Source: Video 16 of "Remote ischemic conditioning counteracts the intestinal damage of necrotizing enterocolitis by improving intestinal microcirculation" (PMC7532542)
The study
The authors induce NEC in newborn mouse pups from postnatal day 5 (P5) to P9 with hyperosmolar formula, hypoxia and oral lipopolysaccharide. In RIC, a hind limb is tied off and released (four cycles of 5 min each way), on two days 48 h apart. They image the gut and its blood flow.

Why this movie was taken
It belongs to tests of whether hydrogen sulfide, a vasodilator gas, has a part in any effect of RIC. By the order of the text, this should be an NEC pup given Stage 2 RIC (started at P6) plus inhibitors of the hydrogen sulfide-making enzymes CBS and CSE (AOAA and PAG, daily by gavage); its own caption was not available. The ileal submucosa is filmed in vivo by two-photon microscopy in an anaesthetised pup, probably at P9. Single panel; green is probably GFP (RosaGFP mice in companion movies). Companion movies show submucosal arterioles; no vessel is labelled here. 20 frames; interval not stated. Scale bar 50 µm.

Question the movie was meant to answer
What do the submucosal vessels and the blood flow in them look like in a pup given this combined treatment?

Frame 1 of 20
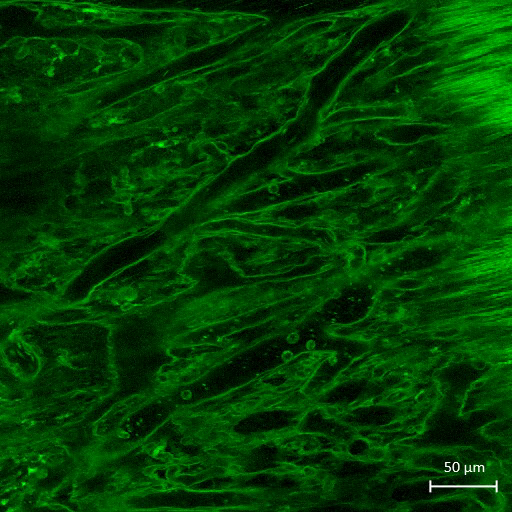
The ileal submucosa carries the small arteries that feed the mucosa and the veins that drain it. Arteriolar smooth muscle sets vessel calibre and thus flow; hydrogen sulfide is known to relax it, partly through potassium channels. Other work links NEC to poor intestinal microvascular perfusion. Here CBS and CSE were presumably blocked during RIC, so the test is whether the vessels stay open and perfused without that source of dilator.

The GFP outlines cells, suggesting a membrane-targeted form, so vessel walls show as thin lines around unlabelled plasma. A long vessel, roughly 20 µm across, crosses the tissue with an open lumen but an uneven calibre, seeming narrower midway, where constriction or a wall leaving the focal plane could explain it. It is probably an arteriole. A wider, roughly parallel vessel, perhaps a venule, holds ring-outlined cells about 8 µm across, probably leukocytes, and small specks that may be platelets. Red cells may be too dim to see, so the first vessel's dark lumen does not prove it is empty. Loose connective tissue lies between, and the bright fibres at one edge are probably muscularis.

Both vessels are patent in this plane; one frame cannot say whether blood is moving.

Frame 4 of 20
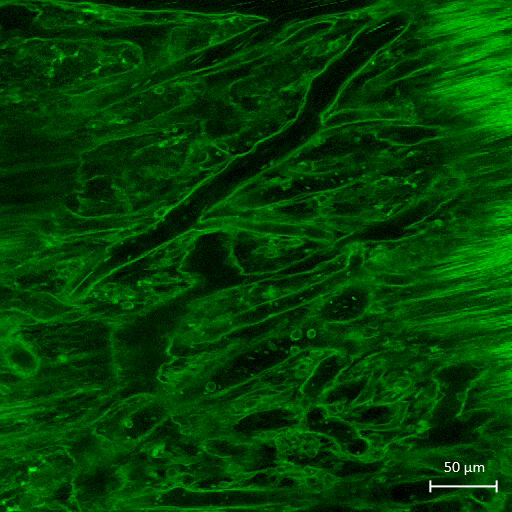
Blood is probably moving through the long vessel. Streaks up to about 20 µm long, along its axis, appear in the lumen in different places from frame to frame, as expected when platelets or other labelled cells travel while the laser scans. In the probable venule the same kind of specks stay short. That difference fits this laboratory's earlier pups, in which fast arterioles were told from slow venules where leukocytes roll on the wall (PMC6918740). The long vessel's walls are sharp along most of its length, with open mouths at two side branches and a lumen still about 20 µm wide. The midway narrowing noted earlier was therefore probably a wall out of focus, not constriction. Tissue elsewhere also slips in and out of focus, so this is no evidence of dilation.

In the probable venule, all four ring-outlined cells creep the same way while the small specks around them change position between frames. The lone cell moves about 19 µm over the three frame intervals toward the group of three, whose members advance only about 3-8 µm. Slow, unequal movement past faster specks suggests leukocytes rolling at or near the wall; a lymphatic with slow traffic remains possible.

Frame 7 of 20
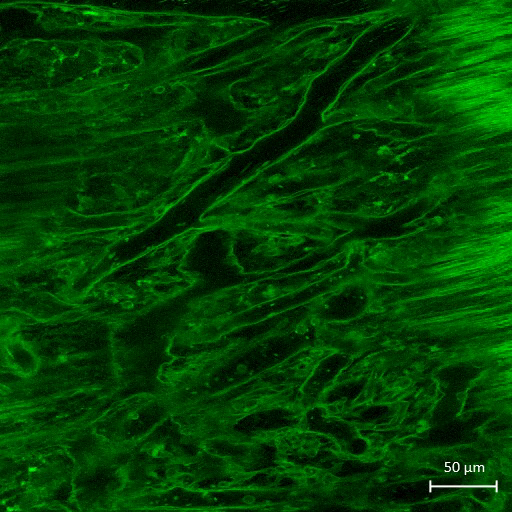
The leukocytes in the probable venule keep creeping along it, while the long vessel stays open and perfused. The lone ring-outlined cell advances in every frame, covering roughly 27 µm over the interval toward the group ahead, faster than before. Two cells of that group move about 6-9 µm the same way; the third, next to the stromal wedge, is too poorly in focus to follow. Steady, unequal movement in one direction fits rolling on selectins or slow carriage in the stream; a lymphatic is still possible. The tracked cells fade by frame 7, probably because they or the tissue leave the focal plane.

In the long vessel, labelled specks and axial streaks keep appearing at new places in the lumen, supporting continuing flow. At frame 5 one wall looks double along some 60 µm, then single again. The surrounding stroma matches that of frame 3, so neither constriction nor depth explains it well; the second line is probably the streak of a labelled cell running fast along the wall. The lumen stays about 20-21 µm wide, so nothing here suggests spasm despite the presumed CBS/CSE block.

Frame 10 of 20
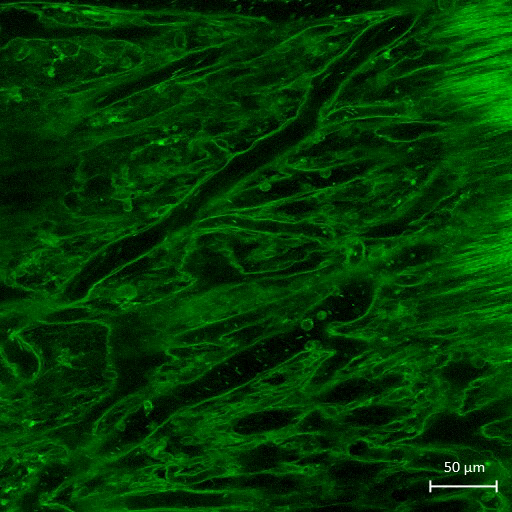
The same leukocytes go on creeping through the probable venule while blood keeps moving in the long vessel. Until frame 9 the long vessel changes little: its sharp stretches stay about 19-21 µm wide, axial streaks come and go, and a larger elongated cell, probably a leukocyte, appears in its lumen for one frame, as expected of fast transit. At frame 10 the stroma and several vessel profiles change together in a single step, to a view much like that of frames 1 and 2. The gut or focus therefore moved back toward an earlier level; the vessels did not remodel, and the slightly narrower, blurred stretches of the long vessel are not evidence of constriction.

At this level a side branch of the long vessel shows specks at its mouth, so that branch is probably perfused too. The probable venule opens into the round profile beside it, as it did at frame 1, with a lumen of roughly 25-30 µm full of platelet-sized specks. That many specks weakens my lymphatic alternative. Of the three leukocytes where the two lumens join, two are the leading cells followed since frame 1: they hold their order and spacing across the depth change and advance about 5-8 µm between frames 7 and 10. The third sits at the stromal wedge, where one of the original three was heading.

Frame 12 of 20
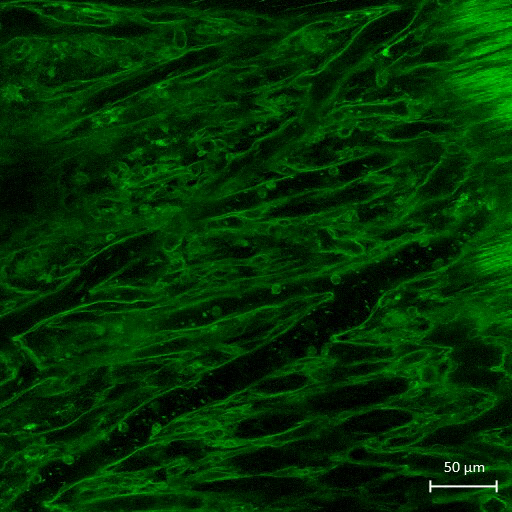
The two leading leukocytes at the venule junction continue their slow creep from frame 10 to 11, by about 2 µm each, close to their average pace so far, while the specks around them change place. The third, against the stromal wedge, does not measurably move. Slow steps by some cells and none by another favour contact with the wall, through selectins or firmer adhesion molecules, over free carriage, although one interval cannot separate firm adhesion from a pause in rolling. New axial streaks in the long vessel show that blood keeps moving there.

At frame 12 the whole tissue changes level in one step, so its new shapes are not remodelling. This depth shows the probable venule as a patent trunk, roughly 30 µm wide, meeting a narrower channel at a sharp wedge of stroma. The round profile described beside it was therefore a slice through this continuing network. Specks and scattered leukocytes lie in both channels, which fits a venous confluence, though flow direction is unproven. The long vessel fades midway because it leaves the plane; its open far stretch still holds specks, so this is not evidence of constriction.

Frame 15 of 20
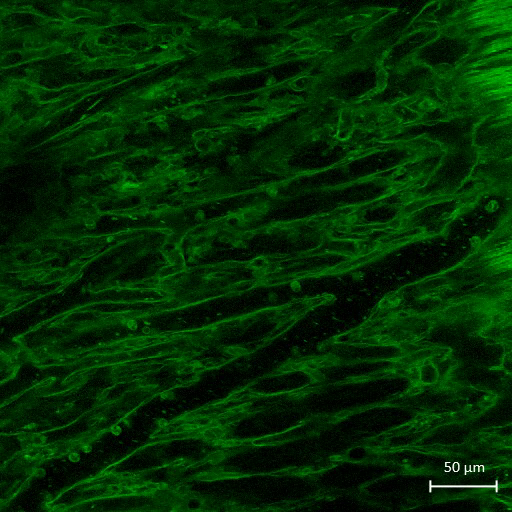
Leukocytes are rolling slowly out of the narrower channel into the wider trunk, which supports my reading of this junction as a venous confluence. Two ring-outlined cells hug the wall opposite the stromal wedge and move past or toward its tip in every frame, each covering roughly 15-16 µm in total while the tip itself barely shifts. A dimmer, similar cell behind them in the same channel covers about 40 µm in the same direction and closes on them, probably because it is carried more freely or rolls on weaker bonds. Specks change place completely between frames, so the blood probably moves faster still, as expected if selectin bonds slow the cells at the wall.

In the other channel, most leukocytes along the walls advance only about 4-6 µm over the three frames, and one about 9 µm over the last two, all toward the junction. Both channels therefore seem to carry cells into the trunk, at different speeds. Unequal capture fits an activated endothelium but does not prove it.

The trunk keeps its roughly 30 µm lumen. Sharper walls and new stromal outlines at frame 15 reflect another change in depth. The long vessel is now too incompletely in plane to judge its calibre.

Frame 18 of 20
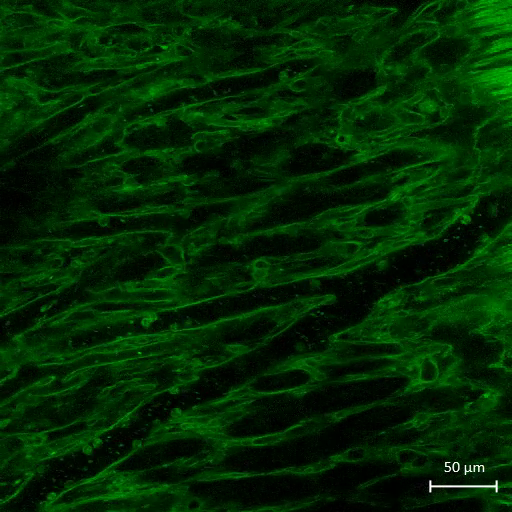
Leukocytes are rolling along both channels toward the trunk, which strengthens the venous confluence reading. The two cells opposite the stromal wedge advance in every frame, the rear one about 14 µm and the front one about 20 µm in total. A fainter cell draws level with the rear one at frame 16 and is ahead of it at frame 17; it is probably the faster cell seen earlier, so neighbours in one stream are slowed to different degrees. In the other channel, a pair at the wall creeps about 9-12 µm toward the junction, and a cell on the opposite wall about as far, while the wedge tip ends almost where it began. Specks still change place completely between frames, as expected if blood runs past cells slowed by selectin bonds.

Farther along the trunk, one leukocyte stays within about 2 µm and only blurs at frame 18. It is probably firmly adherent, perhaps through integrins, so rolling and arrest coexist.

The stroma returns to an earlier level at frames 16-17 and changes again at frame 18 because the imaging depth shifts. The trunk remains about 30 µm wide and perfused despite the presumed CBS/CSE block, but venous patency says little about arteriolar tone.

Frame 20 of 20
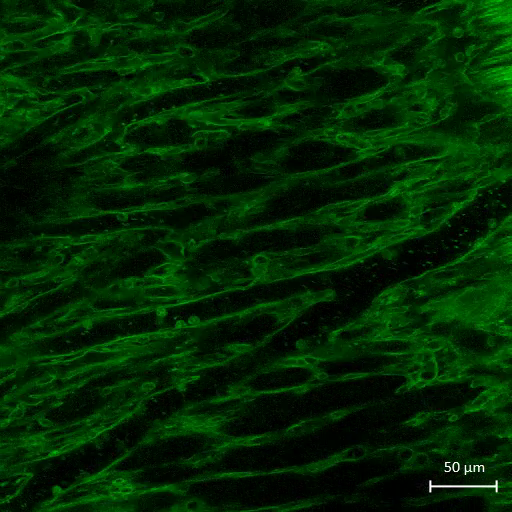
Leukocytes keep rolling toward and along the trunk to the last frame, which again fits a draining venous confluence. In the narrower channel, a bright cell advances about 5-6 µm per frame, gaining on two neighbours ahead of it at the opposite wall, which creep only about 5 µm in total; the tissue's own roughly 3 µm shift is mostly across the channel, so this small advance is probably real. Past the wedge, a leukocyte in the trunk moves on by only about 3-4 µm per frame relative to the tissue, and blurs. In the other channel, one just short of the junction stays put relative to the tissue and is probably adherent. Such uneven progress fits selectin bonds forming and breaking, with firmer holding of some cells.

Fresh specks and short streaks fill the roughly 30 µm trunk at frame 20, so blood still flows. The long vessel still holds an elongated cell at frame 19, then loses clear walls as depth shifts again; this is not evidence of constriction.

Overall, these vessels stay open and perfused despite the presumed CBS/CSE block. Without a frame interval or a matched comparison, this movie alone cannot show whether flow or arteriolar calibre is reduced.

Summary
The submucosa supplies the mucosa through arterioles, whose smooth muscle sets flow, and drains it through venules, where activated endothelium can capture leukocytes. Hydrogen sulfide is a known arteriolar dilator (PMC11505308), and its synthesis was presumably blocked here. This laboratory's earlier pups carried membrane GFP in endothelium, platelets and leukocytes, and showed fast arterioles and slow venules with rolling leukocytes (PMC6918740); the same labelling is probable here. In frames 1-9, a long vessel, probably an arteriole, stayed open at about 20 µm, and its changing, often long axial streaks indicated fast blood. Leukocytes crept along the neighbouring venule in one direction: one moved about 46 µm between frames 1 and 7, and two others about 17-23 µm by frame 11. The imaging depth shifted back and forth and became deeper from frame 12, so new outlines are not remodelling. The deeper view showed two channels joining a trunk about 30 µm wide, probably a venous confluence. Leukocytes moved unevenly along both channels toward the trunk, a faster one passing a slower one at the wall, while others stayed almost still, consistent with rolling and adhesion. Specks, probably platelets, changed place completely between frames, so blood was probably still flowing at frame 20.

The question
Partly. In this pup the submucosal vessels are open and carry blood. Frames 1-9 are best for the probable arteriole, which shows no lasting narrowing; its apparent midway constriction in frame 1 is gone by frame 3. Frames 12-20 show the probable venous trunk, patent and containing moving specks and slow leukocytes. The movie does not show whether the inhibitors removed any effect of RIC. An open vessel can still be narrower or slower than normal. Companion movies show breastfed, NEC and RIC-only pups, with long streaks in the breastfed and RIC-only arterioles and mostly short specks in the NEC pup, but each is a single field with vessels of unmatched order and no stated scan time. The long streaks here argue against stagnant arteriolar blood, not against reduced flow. Depth changes also prevent following arteriolar calibre to the end, and the treatment itself is inferred.

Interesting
1. Leukocytes roll slowly, and some seem to stop, in the probable venules (throughout frames 1-20). The RIC-only companion movie also shows a wide vessel lined with slow leukocytes, so the inhibitors are not needed for this; NEC inflammation or the exposed gut could cause it. Whether blocking hydrogen sulfide would add to it is unclear: reports conflict, and in septic mice CSE inhibition lowered endothelial ICAM-1 and VCAM-1 (PMC10487872). I am fairly sure of the slow movement, but not of its cause. Count rolling and adherent cells in all treatment groups, with Ly6G labelling and antibodies blocking P-selectin or integrins.

2. Leukocytes gather in small groups at the wall (three in frame 1, a row in frame 15, a cluster in frame 20). They may share a patch of activated endothelium, or attached cells may capture others; faster cells catching slower ones (frames 12-17) could also produce groups. Chance is possible; confidence is low. Map cell positions against labelled P-selectin and ICAM-1, and test for clustering beyond chance.

3. Elongated unlabelled spaces lie beside the trunk (frames 12-20). They are probably crypts, whose epithelium would lack GFP: as the view deepens they form a regular array bordered by thin labelled strands and small ring profiles, and the NEC companion movie shows similar dark ovals ringed by capillaries. Oedema or lymphatics remain possible; confidence is moderate. Use an epithelial label (EpCAM) for crypts, an intravenous dextran for leakage, and LYVE-1 for lymphatics.

